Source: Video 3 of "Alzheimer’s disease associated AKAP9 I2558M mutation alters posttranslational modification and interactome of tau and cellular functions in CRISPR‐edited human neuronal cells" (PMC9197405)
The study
The authors use CRISPR-Cas9 to introduce AKAP9 I2558M, a rare variant associated with Alzheimer's disease, into human SH-SY5Y neuroblastoma cells that stably express P301L mutant tau. They differentiate the cells into neuron-like cells and test what the variant does to tau and to cell functions.

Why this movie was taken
It is one of four movies of an oxidative stress assay, covering AKAP9 wild type or I2558M, each with vehicle or N-acetyl cysteine (NAC, a reactive oxygen species inhibitor). This one is I2558M with vehicle, given for 1 h before labelling. CellROX Orange (5 µM, 30 min, then washed out) reports oxidative stress; its signal appears yellow-orange over a grey transmitted-light image of the cells. Single panel, IncuCyte live imaging at 37°C and 5% CO2, one image every 15 min for 1.5 h; the printed clock runs from 0 h 0 min to 1 h 30 min. Scale bar 200 µm; field 0.88 x 0.65 mm.

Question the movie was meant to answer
How strong is the oxidative stress signal in vehicle-treated I2558M cells, in which cells is it seen, and does it change over 1.5 h?

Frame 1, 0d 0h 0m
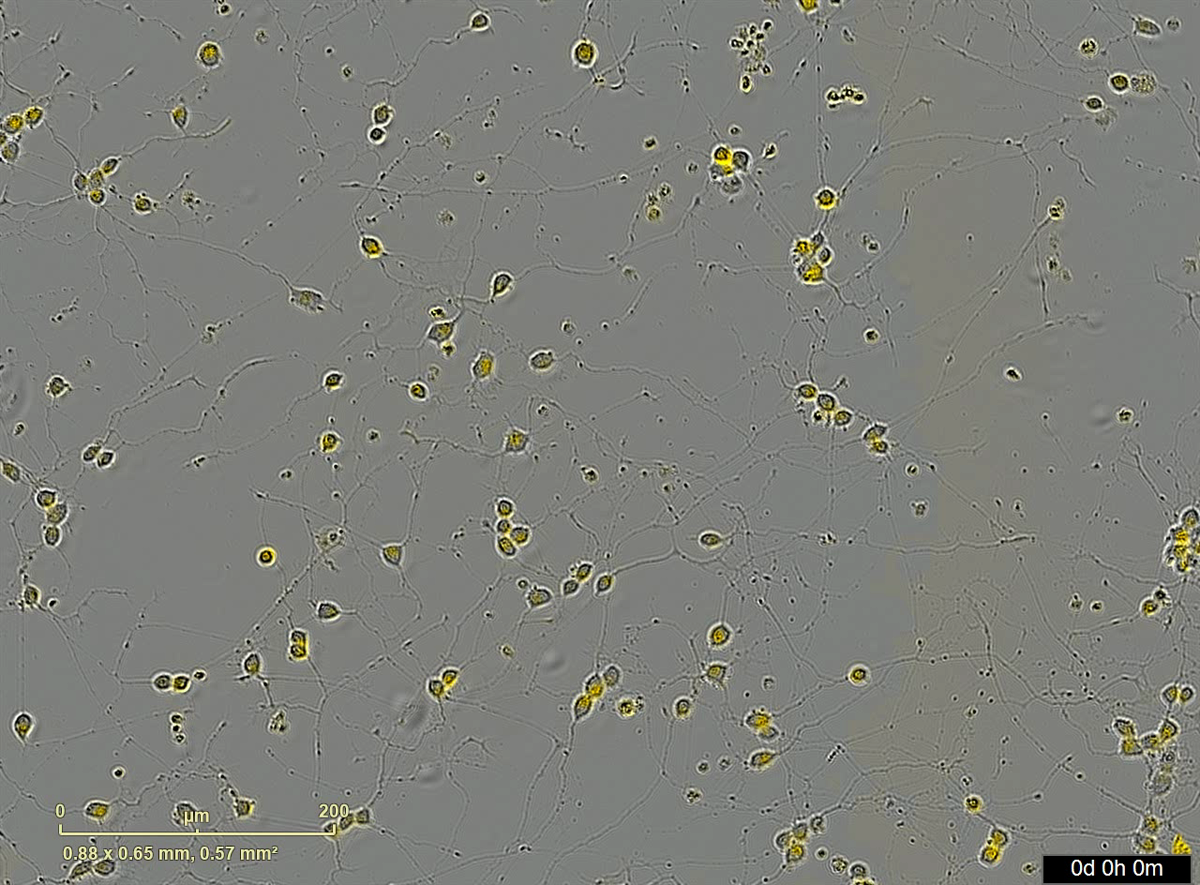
These are SH-SY5Y neuroblastoma cells differentiated into neuron-like cells, with compact somata, alone or in small clumps, joined by a sparse web of long, thin, branching neurites. They carry P301L tau, which is known to bind microtubules poorly and aggregate readily, and AKAP9 I2558M. AKAP9 is a scaffold known to anchor PKA and other signalling enzymes at the Golgi and centrosome and to support microtubule nucleation there. Mitochondria and oxidases continually make reactive oxygen species, which glutathione and antioxidant enzymes normally contain. CellROX becomes fluorescent when oxidised, so it reports the balance of the two; with vehicle instead of NAC, that balance is left unassisted.

At time zero many somata already hold oxidised probe, but unevenly: some are strongly labelled, especially in clumps and among rounded cells, while neighbours are weak or nearly blank. The label fills part of the soma, often to one side, probably cytoplasm around the nucleus. Neurites show little, perhaps because they are too thin to register. Most of the network is intact, though beaded processes and shrunken, fragmented bodies suggest some cells have died. The faint diffuse band outside cells is background. Without the wild-type and NAC movies, this stress cannot be attributed to the variant.

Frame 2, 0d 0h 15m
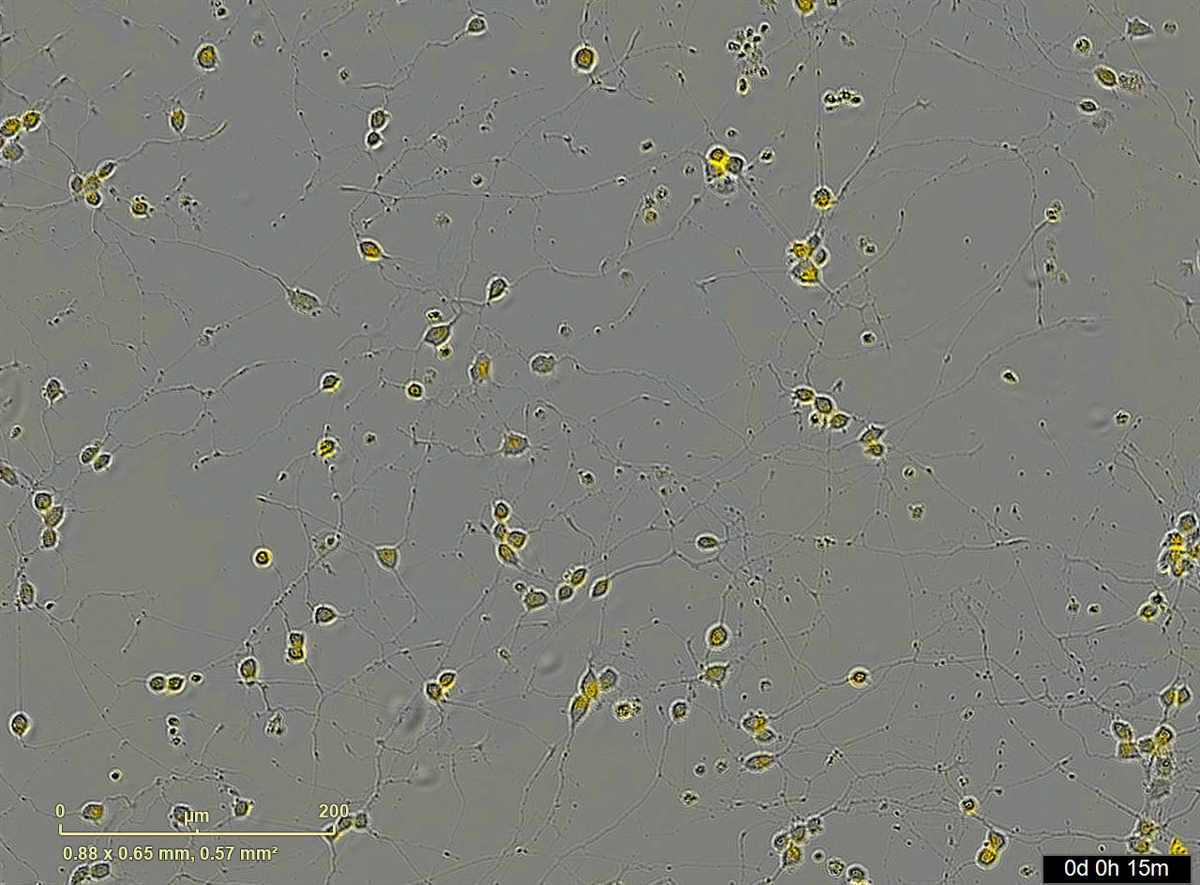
The neurons keep the same ranking of redox states, with perhaps a first small loss of signal. The same somata and clumps carry oxidised CellROX, weak neighbours stay weak and no new group is recruited, but the median soma is about 7% dimmer. That change is too small to read alone, because the diffuse background has also shifted. The differences between cells outlast a single frame, probably reflecting each cell's own ROS production, antioxidant capacity or dye uptake. One rounded soma shows a patchier label.

The surviving cells remodel their processes. Near a pair of somata at upper left, a thin beaded neurite has pulled back about 25 µm, leaving only beads along its old path. At far left, a neurite from a labelled soma instead sends fine branches 15–25 µm toward another neuron's process. Retraction and growth side by side are usual in live neurites, driven by actin and microtubule turnover; nothing here ties either to oxidative stress.

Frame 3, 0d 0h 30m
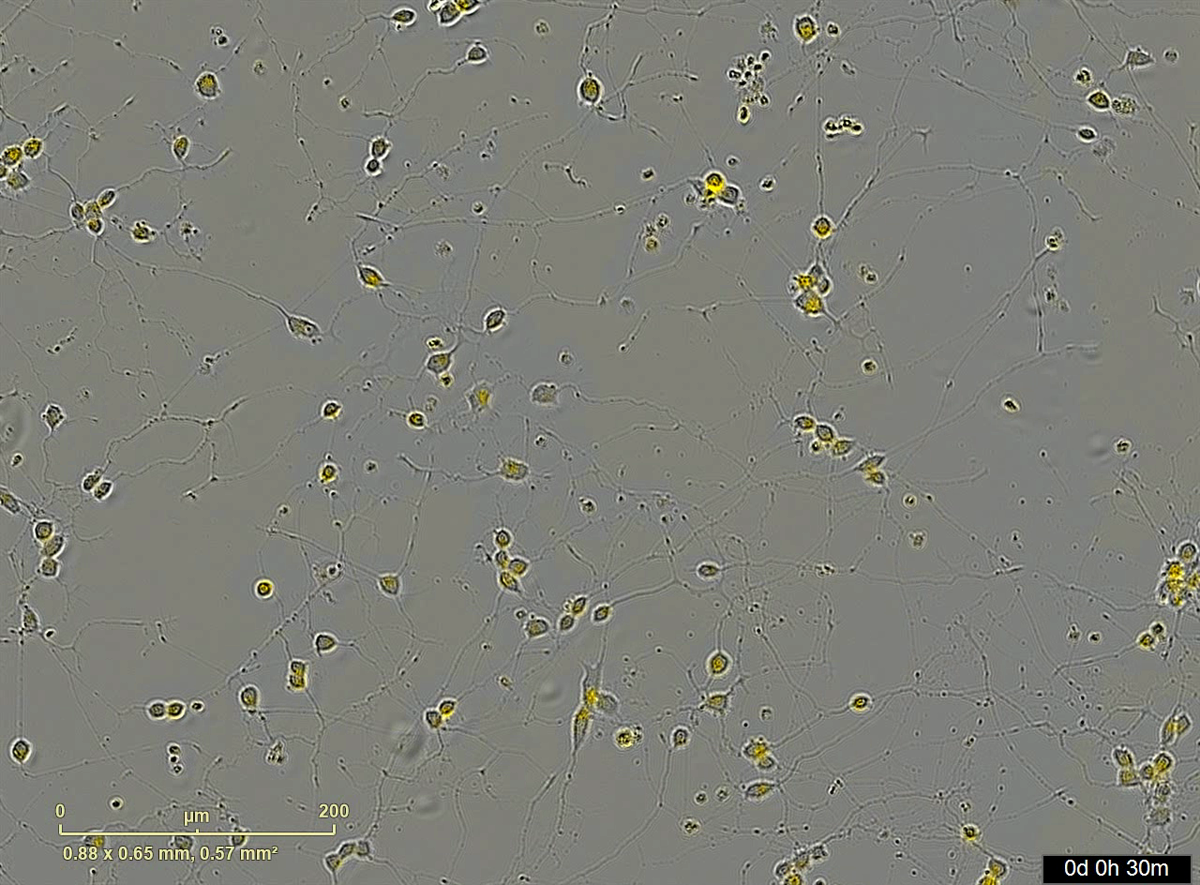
The neurons now show a modest general fall in oxidised CellROX: the median soma is about 13% dimmer than at 0 h, and about four in five dimmed in this interval. This frame is softer, so the size of the step is uncertain. The pattern stays fixed, with no spread of stress between touching cells. The soma that turned patchy at 15 minutes has lost about a third of its signal. Probe leaking out after the wash, photobleaching, thinner spread somata or less fresh oxidation could each contribute.

The clearest movement is in the strongly labelled clump below centre: two compact somata have stretched into a spindle pair, the upper one sending pointed ends up a neurite, probably by new adhesion and actomyosin tension. In the top clump a pale rounded lobe has shrunk. Left of the next clump, a forked neurite tip has put out a thin process roughly 20 µm long, while the beaded neurite at upper left has shortened by about another 30 µm. Heavily labelled clumps therefore contain motile, living cells.

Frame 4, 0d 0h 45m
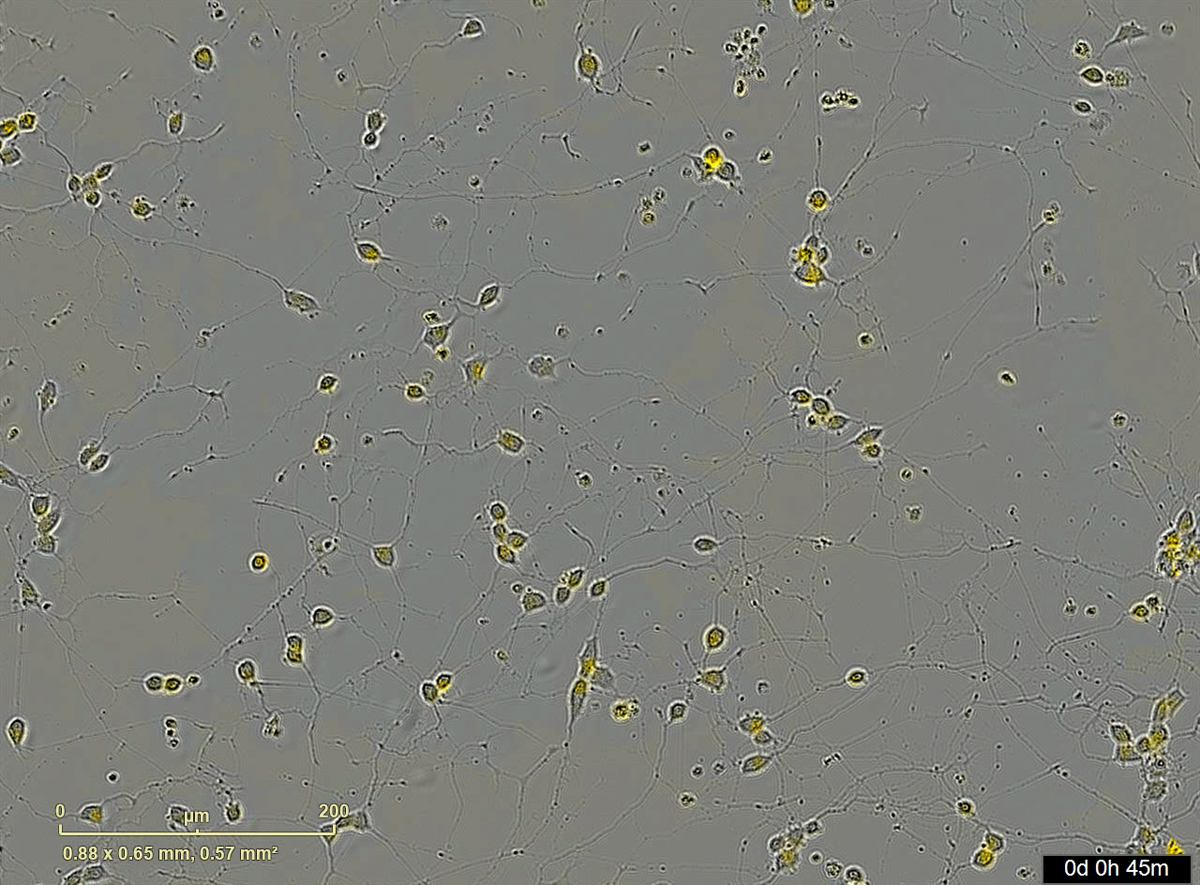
The neurons go on losing signal slowly without changing their pattern: after 45 minutes the median soma is about a fifth dimmer than at 0 h, yet strong cells remain strong and weak neighbours stay weak. Label newly seen at the lower right edge belongs to cells brought into view by field drift. A shared fall with preserved ranking suggests something acting on most cells, such as probe loss or bleaching, though reduced oxidation is also possible.

Remodelling continues. At far left, the neurite that had been growing toward another neuron's forked process now runs into it as one continuous strand, so the two have probably made contact. Left of the strongly labelled clump, the process put out by 30 minutes looks continuous with the segment beyond, perhaps bridging the gap. Elsewhere, a neurite has withdrawn about 15 µm from its thin distal strand and ends in a thickened tip, probably by cytoskeletal retraction. A few somata lengthen or spread, including weakly labelled ones, so this motility does not track the oxidation signal.

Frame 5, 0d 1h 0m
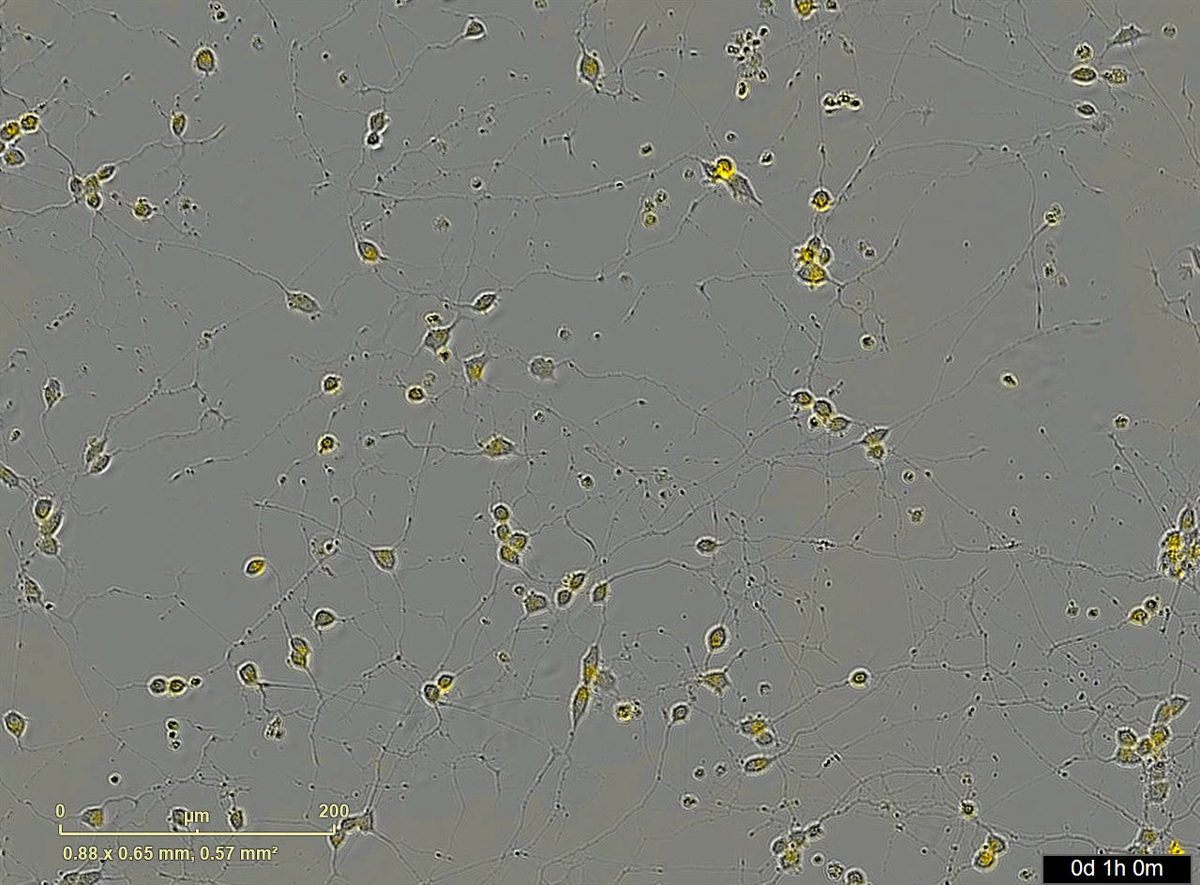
The neurons' label pauses in its decline: the median soma is about 79% as bright as at 0 h, little changed from 45 minutes, and the same somata and clumps rank highest. The diffuse signal between cells has redistributed again, so small differences say little.

The clearest event is a change in cell shape. In the strongly labelled clump near the top, a compact, weakly labelled soma has stretched into a spindle, its pointed end advancing roughly 20 µm along a thin neurite that already ran toward the next clump. Its bright neighbour moved several micrometres the same way and kept its label. Probably actomyosin contraction and tension along the neurite pull the somata, with microtubules guiding the cell body, though the image cannot show these forces. The bright label therefore travels with its cell rather than passing to the weak one it touches.

Elsewhere, one rounded, labelled soma became oval and another flattened. The bridging process beside the next clump has opened a gap again, so that contact was brief, while the new contact at far left persists.

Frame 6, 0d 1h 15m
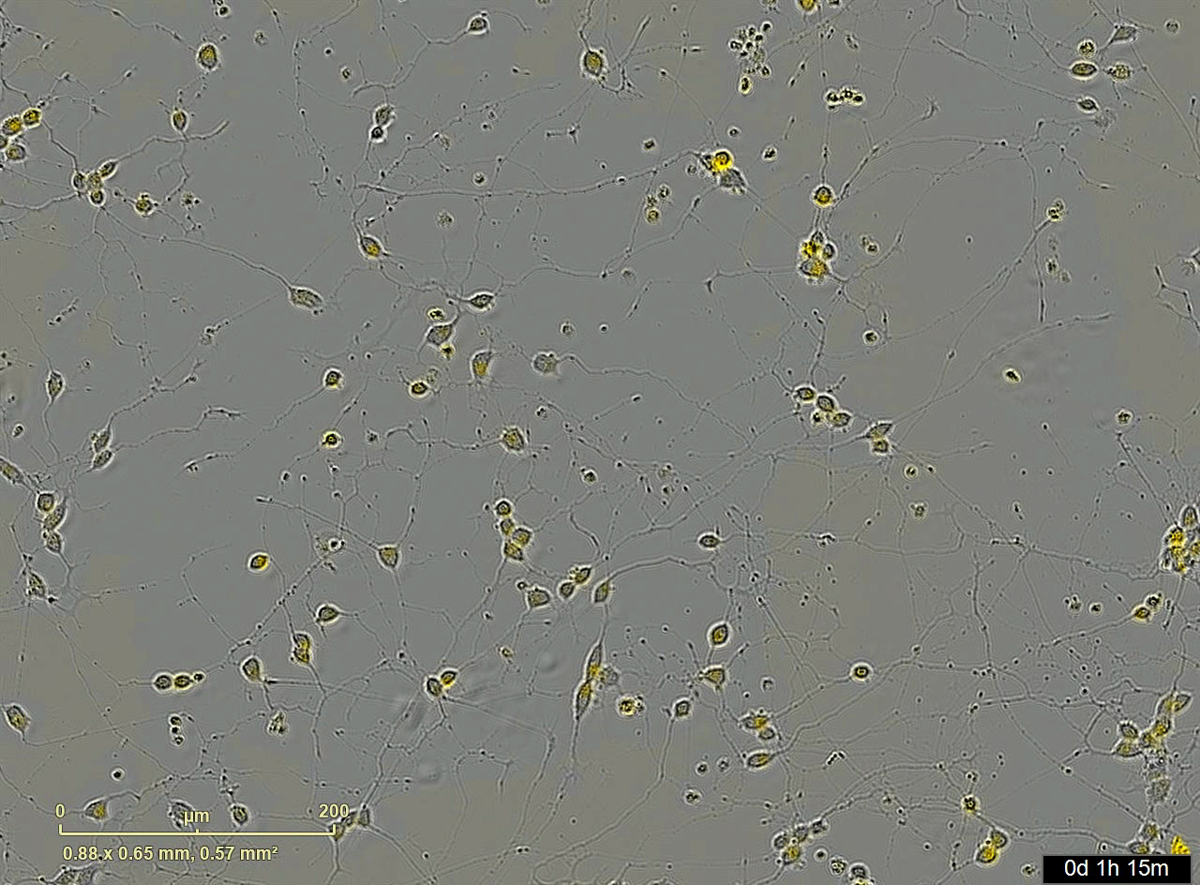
The neurons' oxidised label falls again: the median soma is about 70% as bright as at 0 h, and most dimmed in this interval. Strong cells still outshine weak ones, so 75 minutes have brought no build-up or spread of stress.

In the clump near the top, the weakly labelled soma that had become a spindle has pulled its pointed end back by roughly 15 µm and is compact again, while its bright neighbour has shifted back a few micrometres. The thin neurite ahead remains. The movement at 1 h was therefore a reversible extension rather than sustained migration, probably a shifting balance of adhesion and actomyosin tension.

Near the centre, a moderately labelled, flattened soma has rounded up and shifted about 8 µm toward its short right-hand process, whose faint shaft and beaded end stay in place, while its longer neurite on the other side persists. Tension along that process probably helped draw the body over. At far left, the neurite that made contact at 45 minutes has thinned to a broken, beaded strand, so this connection is failing.

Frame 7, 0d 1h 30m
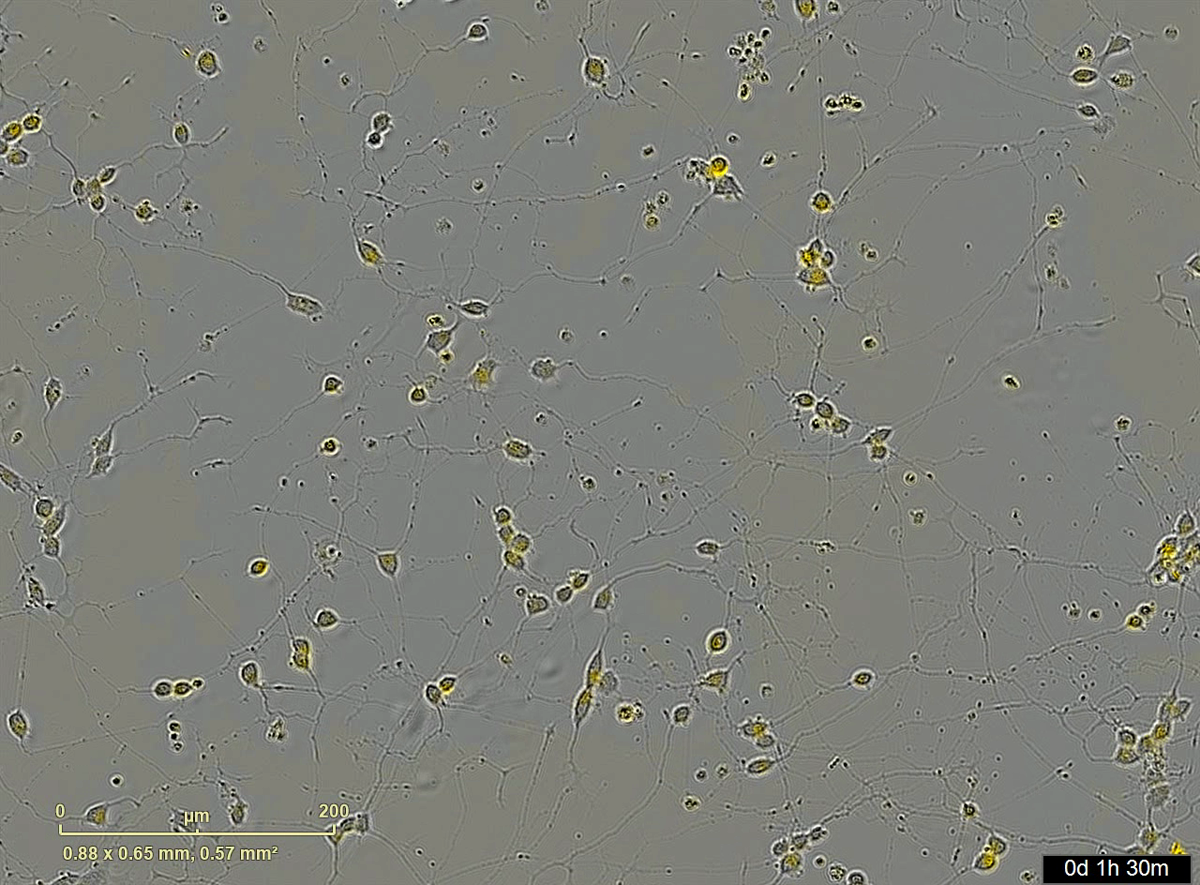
The neurons end the 90 minutes with the same pattern at a lower level: the median soma is about 30% dimmer than at 0 h and nearly all are lower, yet the ranking is largely kept and weak neighbours have not caught up. There is thus no build-up of oxidised probe. The fall does not prove that ROS production dropped, since probe leakage, bleaching or spreading of the somata would also dim it.

The neurites are still exploring. Below and to the right of the clump of labelled cells at upper right, a process that ended narrowly now bears a fan of fine branches about 30 µm across, resembling a growth cone spreading actin-rich filopodia. Farther down, the tip of a vertical process has advanced several micrometres and now meets a long neurite. It meets it where the neurite had thinned to a faint strand, which has thickened again, so this is probably a new contact.

Left of centre, a labelled soma has changed from oval to spiky and spread, probably through new adhesions and protrusions, so a cell with oxidised probe can still remodel.

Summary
These neuron-like cells balance reactive oxygen species, made mainly by mitochondria and oxidases, against antioxidant defences. Oxidised CellROX gives an accumulated readout of that balance. At 0 h many somata already held it, unevenly: some isolated cells and members of clumps were strongly labelled beside weak neighbours, while neurites showed little. Largely the same cells stayed labelled through 1 h 30 min, but the signal faded: the median soma lost about 30%, with no rise or spread through contacts.

The cells kept remodelling meanwhile. By 30 min a strongly labelled clump below centre had stretched from compact to spindle-shaped, and it remained elongated to the end. In the top clump a weakly labelled soma extended at 1 h and partly withdrew by 1 h 15 min. At upper left a beaded neurite retracted over 50 µm in 30 min; at far left another grew, touched a neighbour's process by 45 min and thinned again by 1 h 15 min. Actomyosin and microtubules probably drive these changes. Most of the network persisted.

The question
The movie answers this mostly. Signal is readily visible in many vehicle-treated I2558M somata but varies from strong to nearly absent; it is strongest in some clumped or rounded cells. It does change: about 94% of tracked somata are dimmer at 1 h 30 min than at 0 h, while their ranking is kept. The 0 h, 45 min and 1 h 30 min frames show this best. Display values give only relative change. The matched wild-type and NAC movies also fade, so the fall is not specific to the variant. In the I2558M NAC movie bright debris keeps its signal while cells fade, which argues against a global display change there. Probe leakage, bleaching, cell spreading or reduced oxidation could explain it. One field per condition cannot show whether I2558M raises stress.

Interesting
First, touching somata keep different label levels even as most fade, clearest in the top clump. This could reflect individual mitochondrial or antioxidant states, or unequal dye uptake. I am confident of the difference, unsure of its cause; a ratiometric redox sensor with mitochondrial and viability markers would separate these.

Second, several somata that were rounded at 0 h later elongated or spread, including a pair at the left and the clump below centre. This may be recovery from probe washing, or ordinary motility. I am fairly confident of the shape changes but not of a population trend; tracking cells before and after a mock wash, without dye, would test it.

Third, a labelled soma at upper right moved roughly 20 µm relative to a nearby cell by 1 h 15 min, more than half of it in the first 30 min. A granular body first travelled with it, then separated by several micrometres between 45 min and 1 h 15 min. The soma may have migrated, dragging and then releasing a dying neighbour. Confidence is moderate; faster imaging with membrane and death markers would help.

